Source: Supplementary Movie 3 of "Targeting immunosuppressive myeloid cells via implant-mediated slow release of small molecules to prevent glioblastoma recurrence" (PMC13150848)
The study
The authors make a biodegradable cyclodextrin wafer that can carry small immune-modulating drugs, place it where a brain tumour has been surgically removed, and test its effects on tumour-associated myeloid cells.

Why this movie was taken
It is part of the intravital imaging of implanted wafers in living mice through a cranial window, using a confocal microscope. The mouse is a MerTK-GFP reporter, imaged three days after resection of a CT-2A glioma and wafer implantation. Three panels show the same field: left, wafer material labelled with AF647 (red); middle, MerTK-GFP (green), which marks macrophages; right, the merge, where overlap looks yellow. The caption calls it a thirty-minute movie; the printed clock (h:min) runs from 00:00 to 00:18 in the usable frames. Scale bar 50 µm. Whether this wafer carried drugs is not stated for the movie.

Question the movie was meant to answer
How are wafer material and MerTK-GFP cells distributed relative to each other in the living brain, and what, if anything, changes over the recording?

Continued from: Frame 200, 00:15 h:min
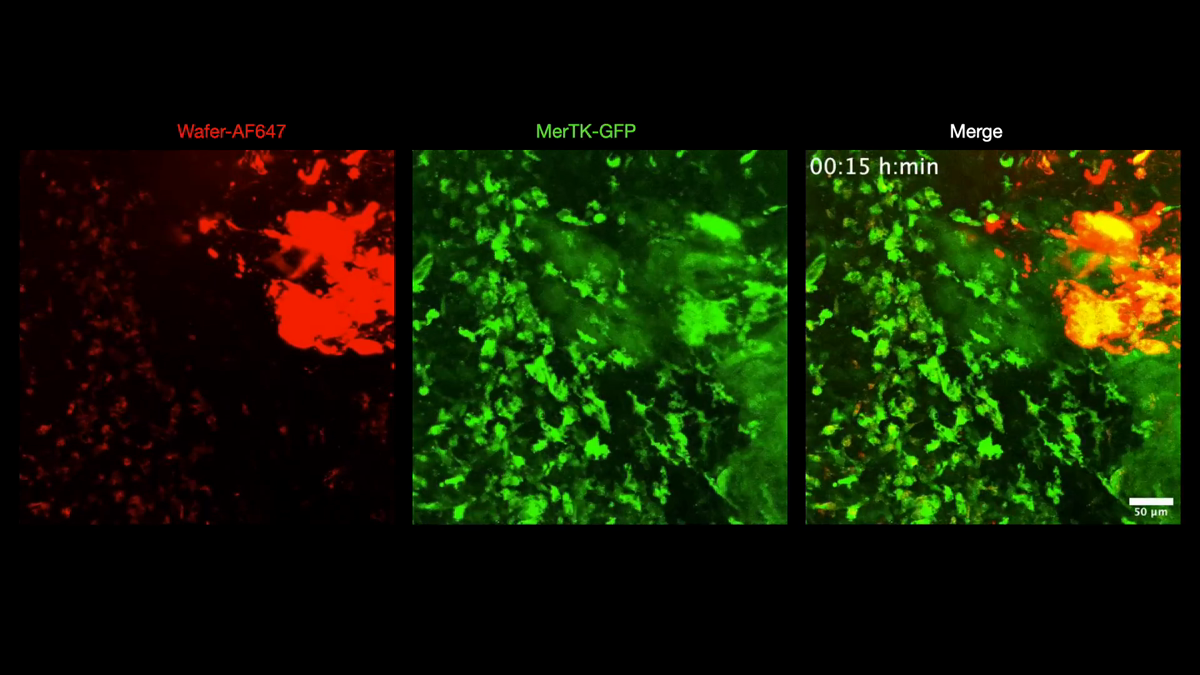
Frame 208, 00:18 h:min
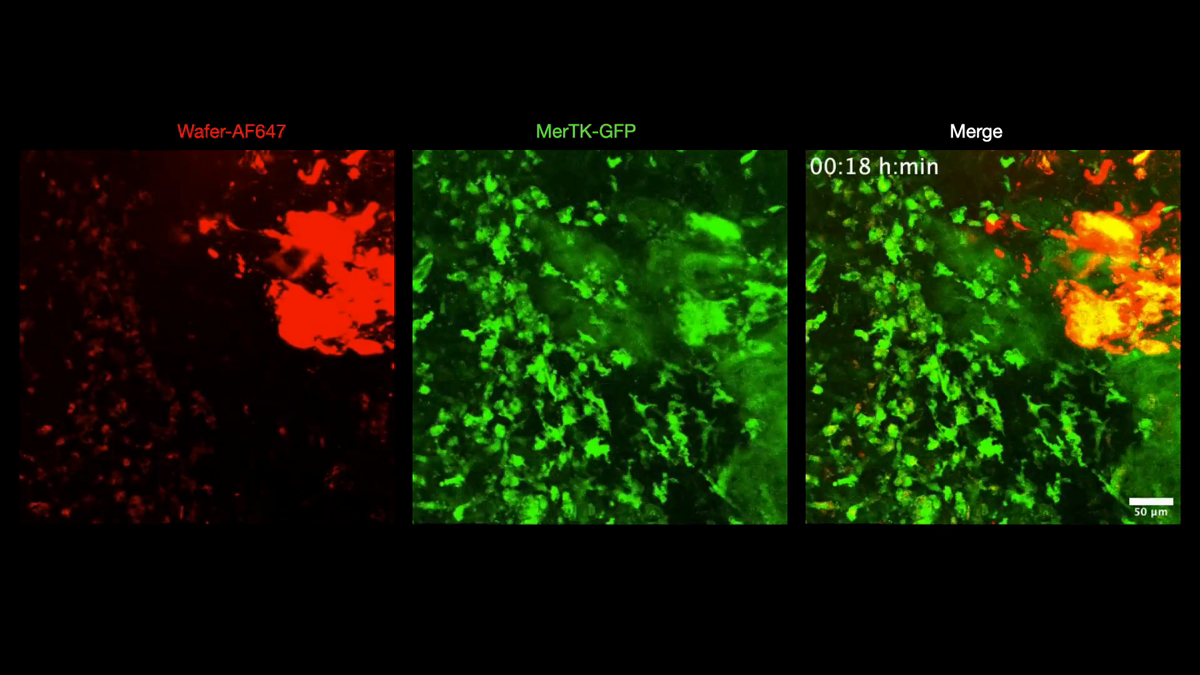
This is a fourth pass through minutes 15 to 18, so the macrophages' behaviour is not independently tested, but the speed of one change matters. The hole-bearing macrophage goes from a short, beaded process to a thin one about 12 µm longer, with a ring-shaped tip, between two successive images less than two minutes apart. By minute 18 the tip has settled back only a few micrometres. That is about 7 µm per minute, whereas microglial processes heading for a laser injury average about 1.6 to 2.6 µm per minute (PMC6513965). An existing process swinging into focus, or a membrane thread stretched by the cell, is therefore at least as likely as new actin growth alone.

The thin GFP-positive border around the rounded gap appears in the same step, so a small depth shift may have revealed both. The dense cluster's smooth body nevertheless breaks into a lobed mass and then slims at its lower end, consistent with local contraction. Meanwhile the outer macrophage makes contact with the label-bearing cell farther out, moving at a more ordinary 2 µm per minute. The deposit is unchanged, and no wafer label visibly enters the hole-bearing cell.

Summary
Three days after tumour resection, MerTK-GFP macrophages crowd the tissue roughly 60-300 µm from a large wafer deposit. MerTK helps phagocytes engulf dying cells, and the wound probably supplies plenty of debris. At 00:00 about 84% of small wafer-labelled spots in the crowd coincide with MerTK-GFP, against about 29% expected by chance, so most of this material was probably taken up before imaging.

Over thirty minutes, macrophages reshape without moving together, but a few travel. An outer cell crawls at about 2 µm per minute from 00:08, touches a label-bearing macrophage by 00:18 and overlaps it by 00:20. A label-bearing macrophage moves about 12 µm inward with its label between 00:23 and 00:30, and a GFP-dim, label-bearing body in the dark space shifts about 25 µm. By 00:15 a small fragment comes to rest against a macrophage, where it stays. A hole-bearing macrophage extends a ring-tipped process by 00:16, which widens into a column by 00:30. Actin-driven protrusion and actomyosin contraction probably drive these changes.

The deposit keeps its outline, and no engulfment is seen to finish. The recording loops, so later passes are not independent evidence. The macrophages look like a largely settled, active population that handles material locally.

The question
The movie answers distribution well and change partly. The wafer forms one large deposit plus scattered fragments, most of them on MerTK-GFP cells, while about a third of bright macrophages show little label. GFP bleed-through cannot explain the overlap in the crowd, because some of the brightest cells have almost no wafer signal. On the deposit itself, infiltration, bleed-through and autofluorescence remain possible, and a flat image cannot prove that spots are inside cells.

Between 00:00 and 00:30 nearly four in five label spots in the crowd keep a counterpart within about 6 µm. I see no population-wide recruitment or release. Mean wafer signal in the crowd falls about 17%, with a smaller fall at the deposit's fringe, which suggests photobleaching, but slow clearance is not excluded. The separate wafer panel restarts one image early, so only the merge is reliable at the very end. Drug effects cannot be judged.

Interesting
1. Wafer label lies among macrophages far from the deposit, across a zone with fewer spots. Some label-bearing cells visibly move with their cargo, but in different directions, so carriage is possible while its net direction is unknown. Fragments may also have spread during surgery. Imaging from day 0, with local photoconversion of labelled cells and macrophage depletion, would separate these.

2. Label-rich macrophages change less over 8 to 15 minutes than label-poor ones, although their GFP is equally bright. Loaded cells may settle, or resident and recruited cells may differ in both motion and uptake; in a mouse glioma, monocyte-derived cells took up more cyclodextrin nanoparticles than microglia did (PMC9922247). Confidence is moderate for the pattern and low for the cause. Microglial fate mapping with a lysosomal marker would test this.

3. Several events resemble early capture: a fragment held between macrophage lobes, a lattice closing around faint specks by 00:30, and a ring-tipped process without label. Each could also be ruffling or a GFP-low cell passing. Confidence is low. Fast volumetric imaging with a membrane or actin reporter and an acid-sensitive wafer dye would show whether material is sealed inside.

